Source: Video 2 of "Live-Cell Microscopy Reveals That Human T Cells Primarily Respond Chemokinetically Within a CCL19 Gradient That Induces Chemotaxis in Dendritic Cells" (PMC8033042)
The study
The authors use an "under-agar" assay with live-cell microscopy to follow how human monocyte-derived dendritic cells (mDCs) and T cells move with no chemokine, in a gradient of the CCR7 ligand CCL19, or in uniform CCL19. Cells are placed in the middle of three wells (3 mm wide, 2 mm apart) punched in 0.5% agar and can move out beneath the gel. For gradients, CCL19 is added to an outer well.

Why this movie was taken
It is the no-chemokine control, with mDCs alone, matured from blood CD14+ monocytes. Red is taken to be the Cytotrack cell dye; it labels whole cells and does not report signalling. Single panel, 10x objective. The printed clock runs from 0 H to 6 H; the methods give one image per minute, but the file has 300 frames, so the exact frame interval is unsure. Scale bar 100 µm. The condition and the well edge are not labelled; the condition is identified from the file number and supplementary caption.

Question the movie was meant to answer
How do mDCs behave over time under agar when no chemokine is added, and do they move, how far and in what directions?

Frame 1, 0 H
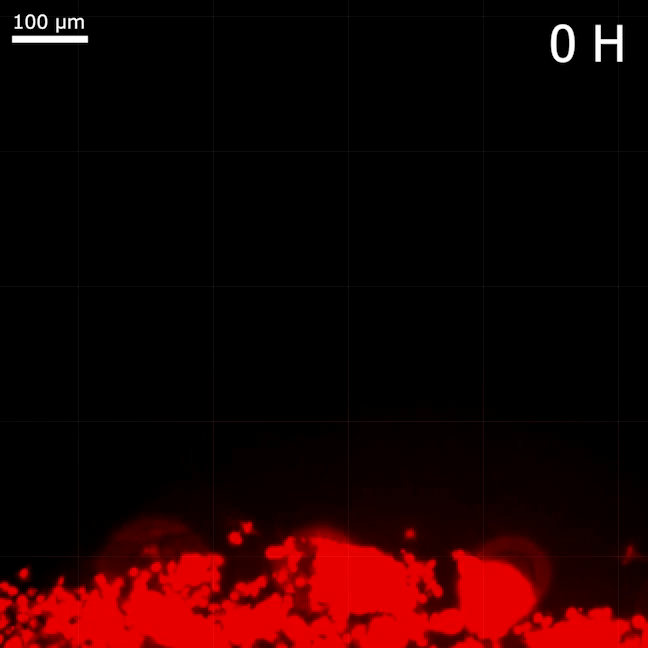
The mature dendritic cells are still massed where they were loaded, probably along the edge of the central well, and have not yet spread beneath the agar. Cytotrack fills whole cells, and it shows a crowded band of mostly rounded cells, many merged into dense clumps too saturated to count. Mature DCs often cluster in culture, so some clumps may be true aggregates, though settling and piling up would look the same. Only a few cells lie just ahead of the band, and one still image cannot say whether they crawled there or were left there at loading. The several hundred micrometres beyond are empty.

In the body, maturing DCs raise CCR7 and follow its ligands CCL19 and CCL21 into lymphatics and lymph nodes. In other confined settings, DCs crawl in an amoeboid way, with actin pushing the front and myosin II squeezing the rear, needing little adhesion. The space between agar and dish should provide such confinement.

With no CCL19 added, this control probes what the cells do unguided: whether they leave, how far they go, and whether their paths hold a direction. Cells starting on one side of empty space can drift outward by random movement alone, so outward spread would not by itself prove attraction.

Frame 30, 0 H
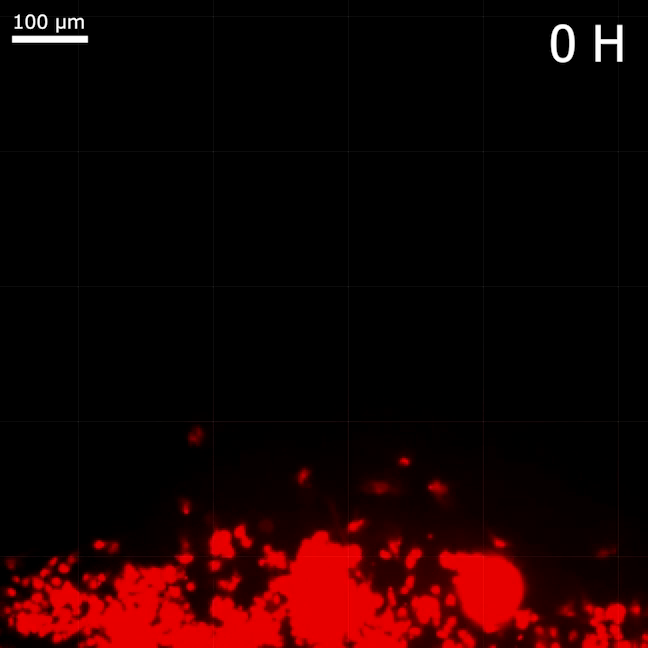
The dendritic cells are leaving the mass one by one, without any added chemokine, so the motor that moves them does not need CCL19. About half a dozen cells now lie beyond the front, and the farthest, roughly 150 µm out, got there by small, steady outward steps. If the frames span the clock evenly, it moved about 4 µm/min. Another cell advanced quickly, then stalled and slipped slightly sideways and back. Such differences between neighbours, along with irregular, changing outlines, favour active crawling over fluid carrying them, probably actin-driven amoeboid motion under the gel. The cells' dimmer Cytotrack signal probably reflects flattening or a different focal level.

Within the first few minutes the blurred halos over the large clumps disappear, probably as these clumps sink into focus. Gaps then open in the band while the clumps persist, and one becomes a compact ball. Settling accounts for part of that change, but the outline keeps rounding afterwards, which favours a true, cohesive aggregate. Outward is still the only open direction, so this early spread does not show guidance.

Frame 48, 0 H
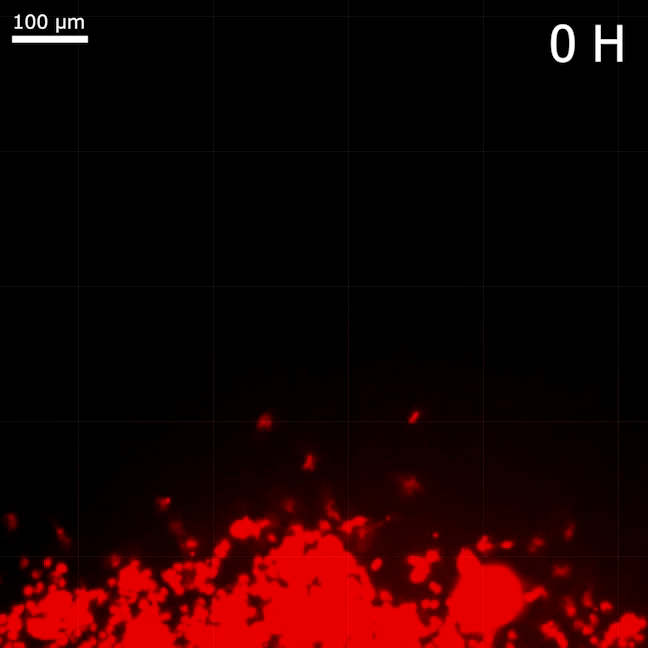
Without CCL19, the dendritic cells keep crawling but do not hold an outward course. The leading cell turns and travels about 90 µm parallel to the front, gaining only some 20 µm outward, at its earlier pace of roughly 4 µm/min if frames are evenly spaced. Its motor persists while its heading changes. A second cell goes outward about 60 µm, then slows and swerves from side to side. A third retreats about 40 µm toward the mass, reverses and passes its starting point, while another returns almost to the band. Neighbours going opposite ways at once rule out bulk flow as the main cause and argue against a shared cue, though a few cells cannot exclude a weak bias.

One faint cell stretches to several times its length, then shortens again and slips back; probably its front advanced before its rear let go, and then lost grip. Such turns probably reflect spontaneous repositioning of the actin-rich front. The compact ball behind stays intact.

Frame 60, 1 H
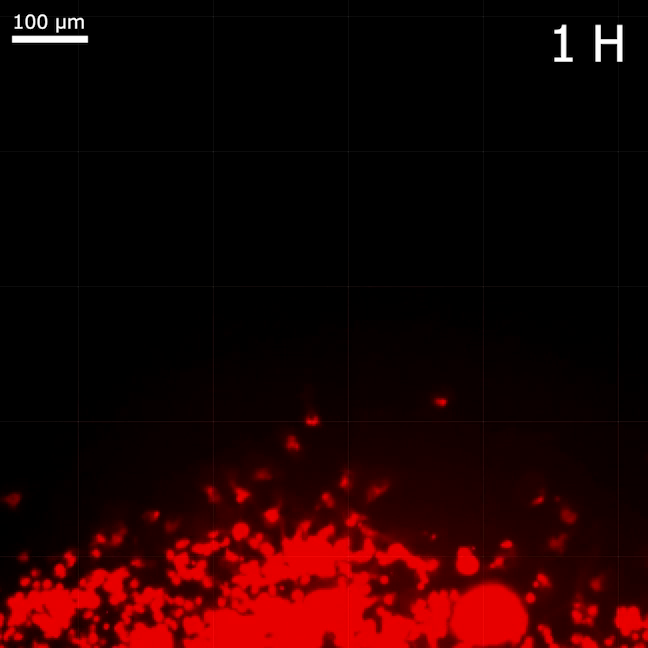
More dendritic cells are leaving the mass without CCL19, roughly doubling the scatter ahead of its central part, yet those already out still wander. Two neighbours about 75 µm apart pass each other: one crawls about 50 µm outward while the other drifts sideways and some 30 µm back, both at 3 to 4 µm/min if frames are even. A third slips back about 30 µm, then turns sideways and outward again. The leader gains only about 20 µm outward while going further sideways. Recruitment from the crowd, rather than straighter paths, is therefore swelling the outer population, as expected for random motility from a dense source.

The central mass is also loosening, with gaps opening inside it and single cells freeing at its edge. Crawling cells probably pull weak contacts apart there. The compact ball instead grows rounder and separates from an adjoining clump, as tightly cohesive or contractile cells would, though settling could contribute.

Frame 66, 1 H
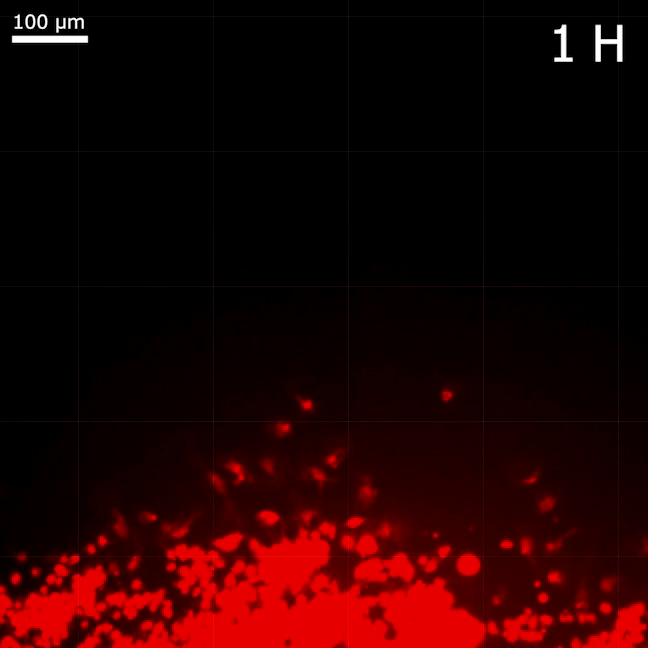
The clumped dendritic cells are now pulling together while free cells crawl away. The large ball loses its separate outline early in the interval and merges with the central mass, and the far edge of the merged body draws in by some 60 µm. The smaller lumpy aggregate that had just come off the ball stays apart and rounds into a sphere, and a ragged strand breaks into compact clumps. Such merging and rounding suggest strong cell-cell adhesion plus cortical contraction, although saturation could hide overlap. Neighbouring clumps thus have opposite fates within minutes: one fuses with the mass and the other stays isolated.

Ahead of the centre, most crawlers now gain outward ground, about 20 to 35 µm each (roughly 3 to 5 µm/min if frames are even). Meanwhile the leader backs slightly before advancing, and an elongated neighbour mainly moves sideways and shortens. Some rounded cells nearby barely shift, which argues against drift or flow. This shared outward phase is more ordered than before; crowding behind, or signals from the cells themselves, could bias it, but it is too brief to distinguish from chance.

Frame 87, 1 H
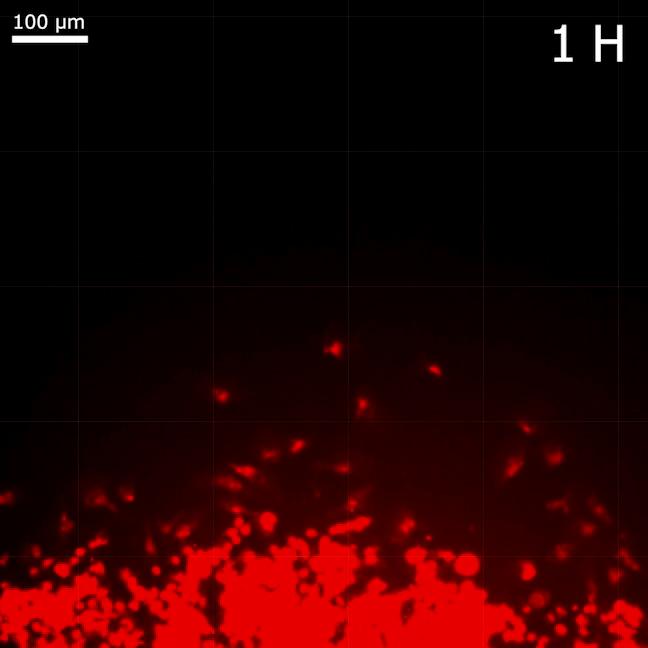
The dendritic cells are still exploring without CCL19, but one now shows that an unguided cell can make a long, nearly straight run. It starts among the scattered crawlers, passes a former front-runner and travels about 160 µm outward, becoming the farthest cell. Its pace rises from about 4 to nearly 10 µm/min if frames are even, probably because a stable actin-rich front and rear myosin contraction reinforced each other.

The cell it appears to overtake instead backs up about 50 µm, while another veers sideways, gaining some 40 µm outward. Two to the side advance 60 to 70 µm. The shared outward phase has thus partly broken up: outward movement still predominates, but headings remain individual, fitting persistent random motility from a crowded source.

More cells emerge along both flanks, so the whole front is releasing crawlers. The rounded aggregate stays put, arguing against flow, while the central mass keeps rearranging and opening gaps.

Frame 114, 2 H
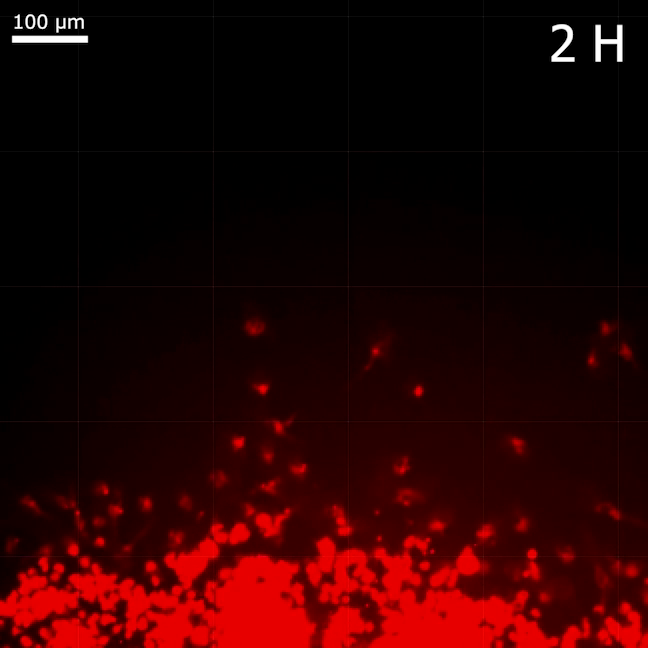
The dendritic cells keep their motor running without CCL19, but no single cell holds the lead. The long-distance runner starts to fall back even before a neighbour draws up close behind it, then keeps going, losing about 100 µm while veering some 75 µm sideways. The two stay distinct as they pass, so contact may have deflected the runner but did not start its retreat. The neighbour gains about 70 µm outward and stretches, with a faint broad front and a thin tail, probably an actin-rich front pulling on a rear slow to let go. A third cell swerves one way and then the other, yet nets some 90 µm outward, crawling at about 4 to 5 µm/min if frames are even.

On one flank, three cells reach nearly the same distance, at least one gaining about 90 µm, while others there slip sideways or back. The farthest position has advanced only about 30 µm, as expected when straight runs are temporary.

Behind, the central mass splits around a widening gap, probably as contracting clumps pull apart and cells leave.

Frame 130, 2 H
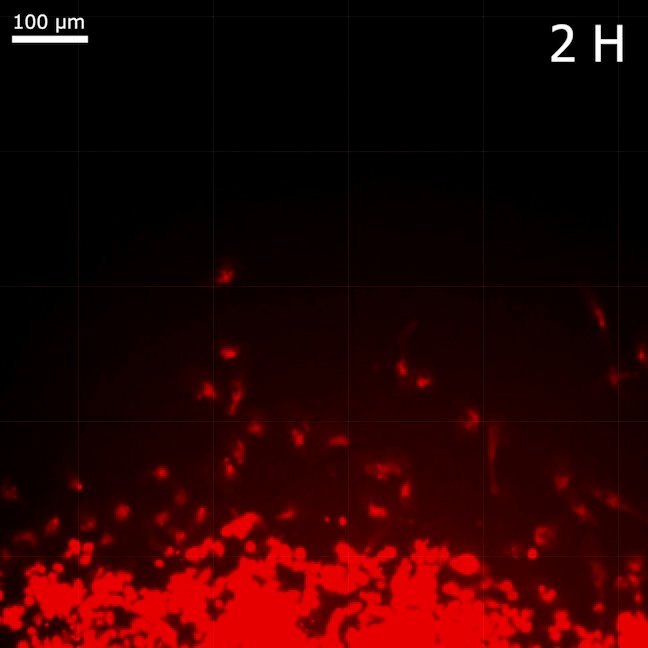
The dendritic cells now show that unguided movement can look locally coordinated. Ahead of the centre, the leader keeps its lead, crawling about 65 µm outward and some 40 µm sideways at about 4 to 5 µm/min if frames are even. Several cells behind it veer outward to the same side. A path opened under the gel or cell-derived signals could align them, but chance remains possible.

The trend is not general. A stretched neighbour first keeps its broad front and trailing tail, then its body retreats and turns sideways, leaving a thin process on the former front side. This suggests it re-polarised: actin-driven protrusion probably shifted elsewhere as the old front lost traction. A nearby cell only jitters, and the flank trio crosses and disperses with little net gain. Another cell stretches to roughly 120 µm, then partly shortens, probably because its rear releases late.

Rounded cells near the mass stay put, arguing against drift. Cells now bridge much of the central gap, so that split was temporary.

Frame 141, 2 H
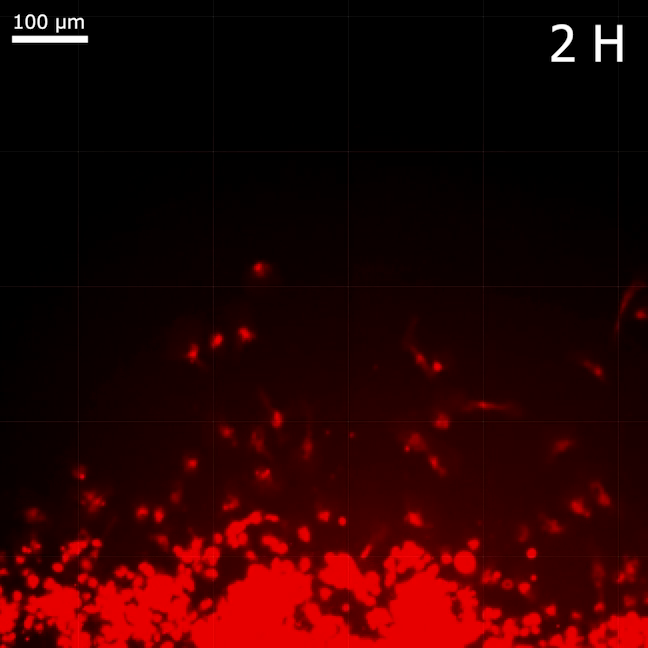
The dendritic cells' alignment toward one side dissolves, yet most of them still gain outward ground together. Of 22 cells that could be followed ahead of the mass, 15 gain more than 10 µm outward and none loses as much, although their sideways headings differ. Chance could produce such a spell, but so could a weak push from crowding or from signals the cells make themselves. The leader gains about 20 µm outward, then curves along the front and slips slightly back, netting about 45 µm sideways. Of three cells behind it, two lean to the opposite side, one of them stalling, while the third climbs about 80 µm, roughly 6 µm/min if frames are even, until they stand nearly abreast. The farthest reach therefore barely changes while the space behind fills.

One stretched cell re-polarises clearly: its body pulls about 55 µm outward, it shortens, then re-extends roughly parallel to the front, probably releasing its rear before actin pushes along a new axis. Nearby, a thin process stays almost fixed as its cell body shifts, suggesting local attachment. Two central cells stall and extend faint outward processes, which may be exploratory.

Behind, a clump at the mass's edge loosens into strands and single cells, so cohesion is reversible. A rounded cell beside it stays put, again arguing against flow.

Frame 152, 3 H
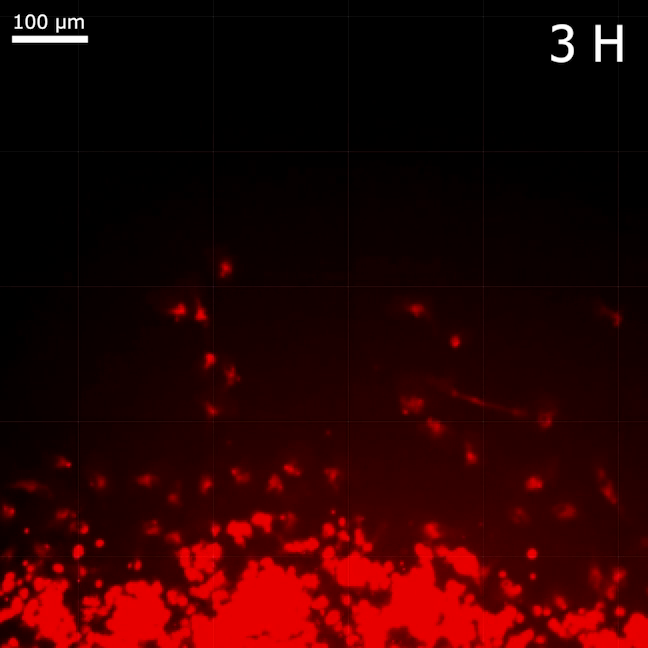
Halfway through the clock, the dendritic cells remain as motile as before, and a cell at the side overtakes the central leader. The leader slips back about 20 µm, then recovers it, netting only some 45 µm sideways. Meanwhile a stretched cell at the side gathers itself up, climbs about 60 µm at roughly 6 to 7 µm/min if frames are even, and crawls out of view from beyond the leader's distance. Behind the leader, two neighbours pass closely: one climbs about 85 µm while the other retreats about as far, both also at 6 to 7 µm/min. Their opposite headings in the same place argue against a strong shared gradient. Others retreat after near contact, so collisions may trigger turns, though chance could do the same.

One cell's thin outward process now looks exploratory: its body follows it about 65 µm, mostly early, then stalls as the process disappears. Actin probably pioneered that path before the rear contracted. A stretched neighbour instead lengthens to about 140 µm, with its tip near another cell, probably anchored at its ends.

Behind, the rounded aggregate loses its outline as it joins the adjoining clump, while the crowded flank gathers into clumps separated by wider gaps, so cohesion and dispersal continue together.

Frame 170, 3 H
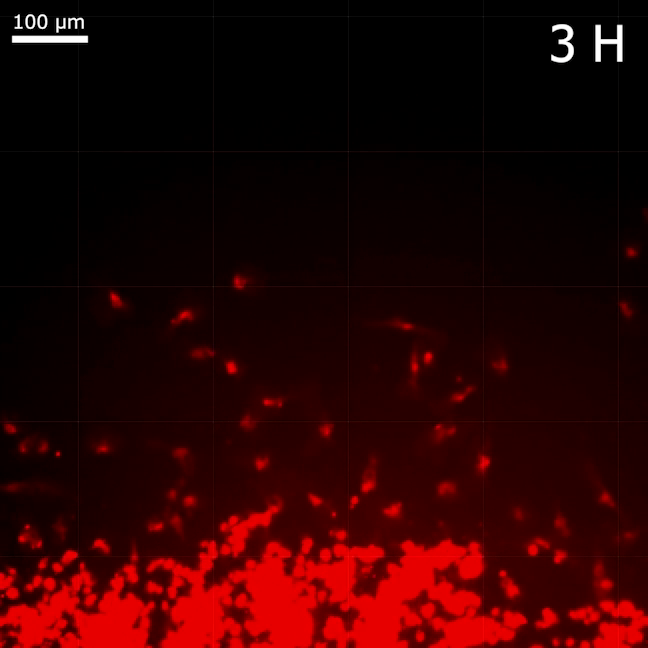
The dendritic cells keep filling the space near the mass while the front-runners turn, so the population spreads more by recruitment than by directed advance. The leader of the central group slips back slightly. Beside it, two neighbours first travel together along the front; one carries on for about 85 µm, roughly 4 µm/min if frames are even, while the other turns back. The farthest cells enter from the side, one of them where a cell had crawled out of view and perhaps the same cell, so they show no outward run within view.

Nearer the mass, one crawler climbs steadily about 85 µm and another arcs outward about 60 µm, but a third falls steadily back about 80 µm toward the mass. Such divergence again fits individual steering.

The previously stretched cell gathers up its length early, then crawls outward and stops beside a neighbour, probably after an anchored end let go and myosin contracted it. Another cell leaves the edge behind a long outward process, probably actin-led. Behind, clumps join into a slanting strand, perhaps through adhesion and pulling, though saturation hides cell boundaries.

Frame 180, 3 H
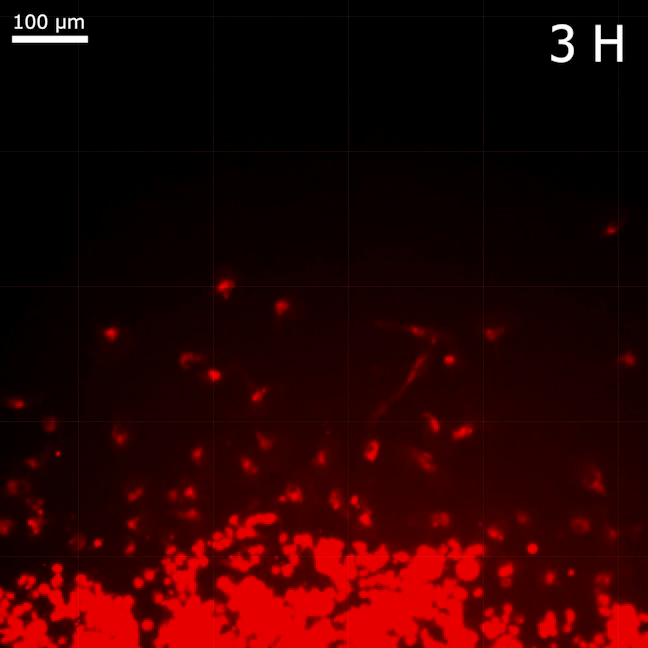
The dendritic cells keep reorienting rather than holding a lead, and for once more of them fall back than advance. Of 31 cells that could be followed, 14 lose more than 10 µm and 8 gain as much, a swing that random steering can produce and a steady outward cue should not. Ahead of the mass, the front-runner slips about 30 µm back and 55 µm sideways, while its neighbour first crawls sideways toward it, then turns outward about 40 µm and takes over the central group's lead. At the side, two cells only about 75 µm apart diverge: one gains some 30 µm outward while the other steadily retreats about 65 µm, roughly 6 µm/min if frames are even. Opposite headings in one neighbourhood again argue against a shared gradient.

One cell elongates to about 120 µm while staying largely in place, probably because its adhesive ends resist myosin contraction. The cell that had left the edge behind a long process moves about 40 µm outward, roughly to where the process had reached, as it shortens; this supports actin-led probing followed by the body.

Behind, a cell frees itself from the slanting strand's tip, and a gap opens beneath the strand, so the mass still supplies crawlers as its contacts rearrange.

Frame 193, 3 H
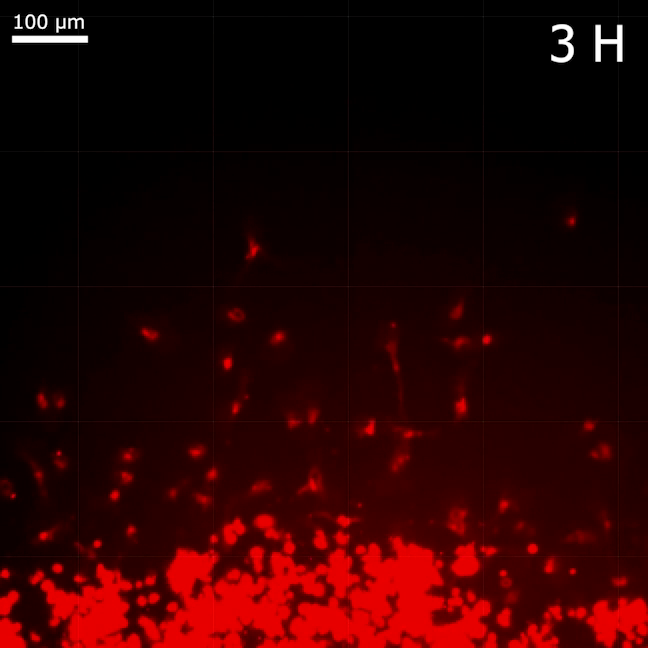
The dendritic cells keep crawling in opposing directions, so even a fresh outward run shows no common guidance. The central leader gains about 50 µm outward and 40 µm sideways, mostly early, then slows and stretches. Its neighbour retreats about 40 µm while another cell passes it on the way out, covering some 85 µm at roughly 5 µm/min if frames are even. At the side, one cell falls back about 90 µm while the farthest mainly moves sideways.

The long stretched cell first withdraws its outer end, then re-extends along a steeper axis. Its body climbs about 55 µm behind a forked, broadened front while a long tail remains. Probably a failed front was replaced by new actin protrusion faster than myosin could pull in the rear.

Behind, the slanting strand breaks into compact clumps, probably as tension and cohesion round up its parts, while loose cells beside it gather into a denser clump.

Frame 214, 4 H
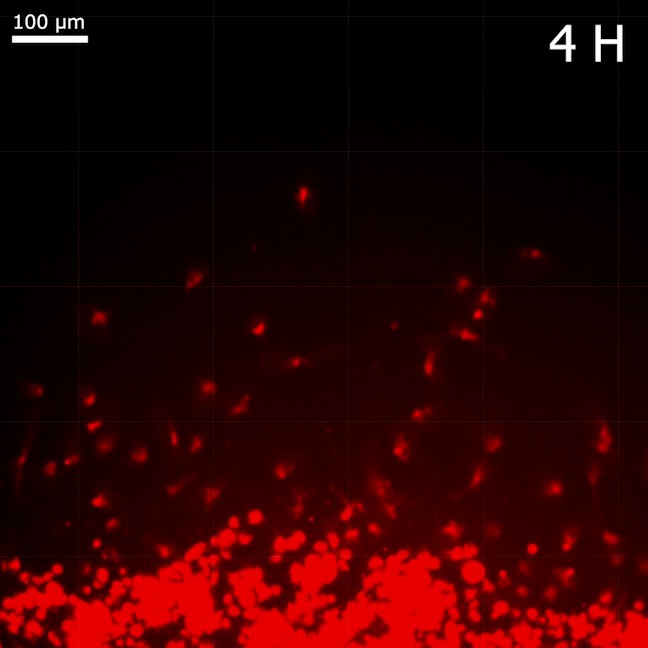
The dendritic cells produce another persistent outward run without CCL19, while neighbours turn around it. The central leader climbs about 70 µm and crosses a similar distance sideways, roughly 4 µm/min if frames are even, becoming the farthest cell in view. It leaves a tiny speck fixed where it set off, perhaps a fragment of its rear. Meanwhile the former farthest cell, at the side, retreats about 45 µm.

The long stretched cell first advances about 60 µm and gathers up its tail, then reverses and falls back about 90 µm, probably as myosin retracts the rear before actin builds a front elsewhere. A speck beside its path does not move with it; a neighbour's trailing end had left it there before this cell arrived.

Two cells approach to within about 30 µm, then part: one continues sideways and back toward the mass, the other doubles back and outward. Contact could trigger such turns, but chance remains possible. Four others draw together at the side, where one has climbed about 95 µm.

Behind, an arch of cells bounding a new gap merges briefly into a sausage-like clump, then breaks up again, so cohesion stays reversible.

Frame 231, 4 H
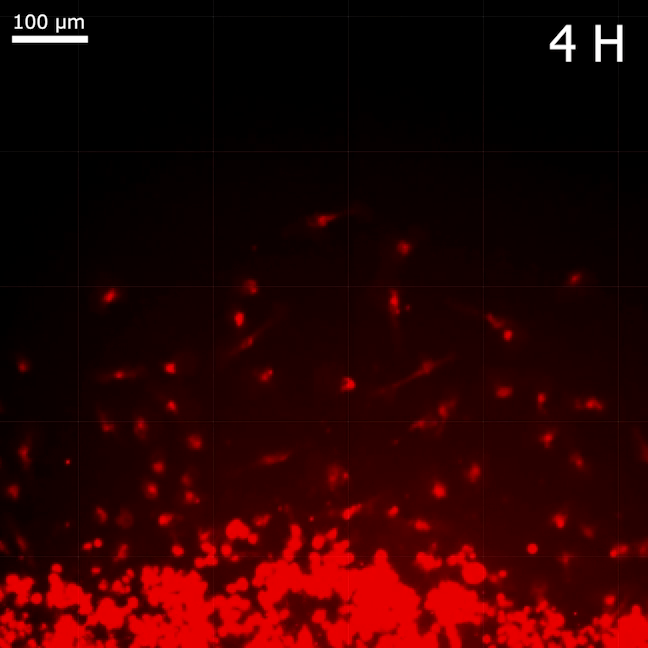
The dendritic cells break out of a temporary gathering in opposite directions, so sharing a place still does not give them a shared heading. Of the four cells that had drawn together at the side, two travel about 80 to 95 µm sideways toward the centre while gaining some 45 µm outward. The other two slip about 30 µm back, one also moving away from the centre. This favours a chance encounter over stable cohesion or a lasting local attractant. The leader holds still behind a thin tail, then falls back about 35 µm and stretches parallel to the front, probably re-polarising its actin.

A central crawler covers about 110 µm obliquely outward, roughly 6 µm/min if frames are even. A nearby cell stretches to about 150 µm, then partly shortens with its body almost fixed, probably anchored at both ends.

Behind, neighbouring clumps join across a gap as another opens, while a rounded aggregate stays put, again arguing against flow.

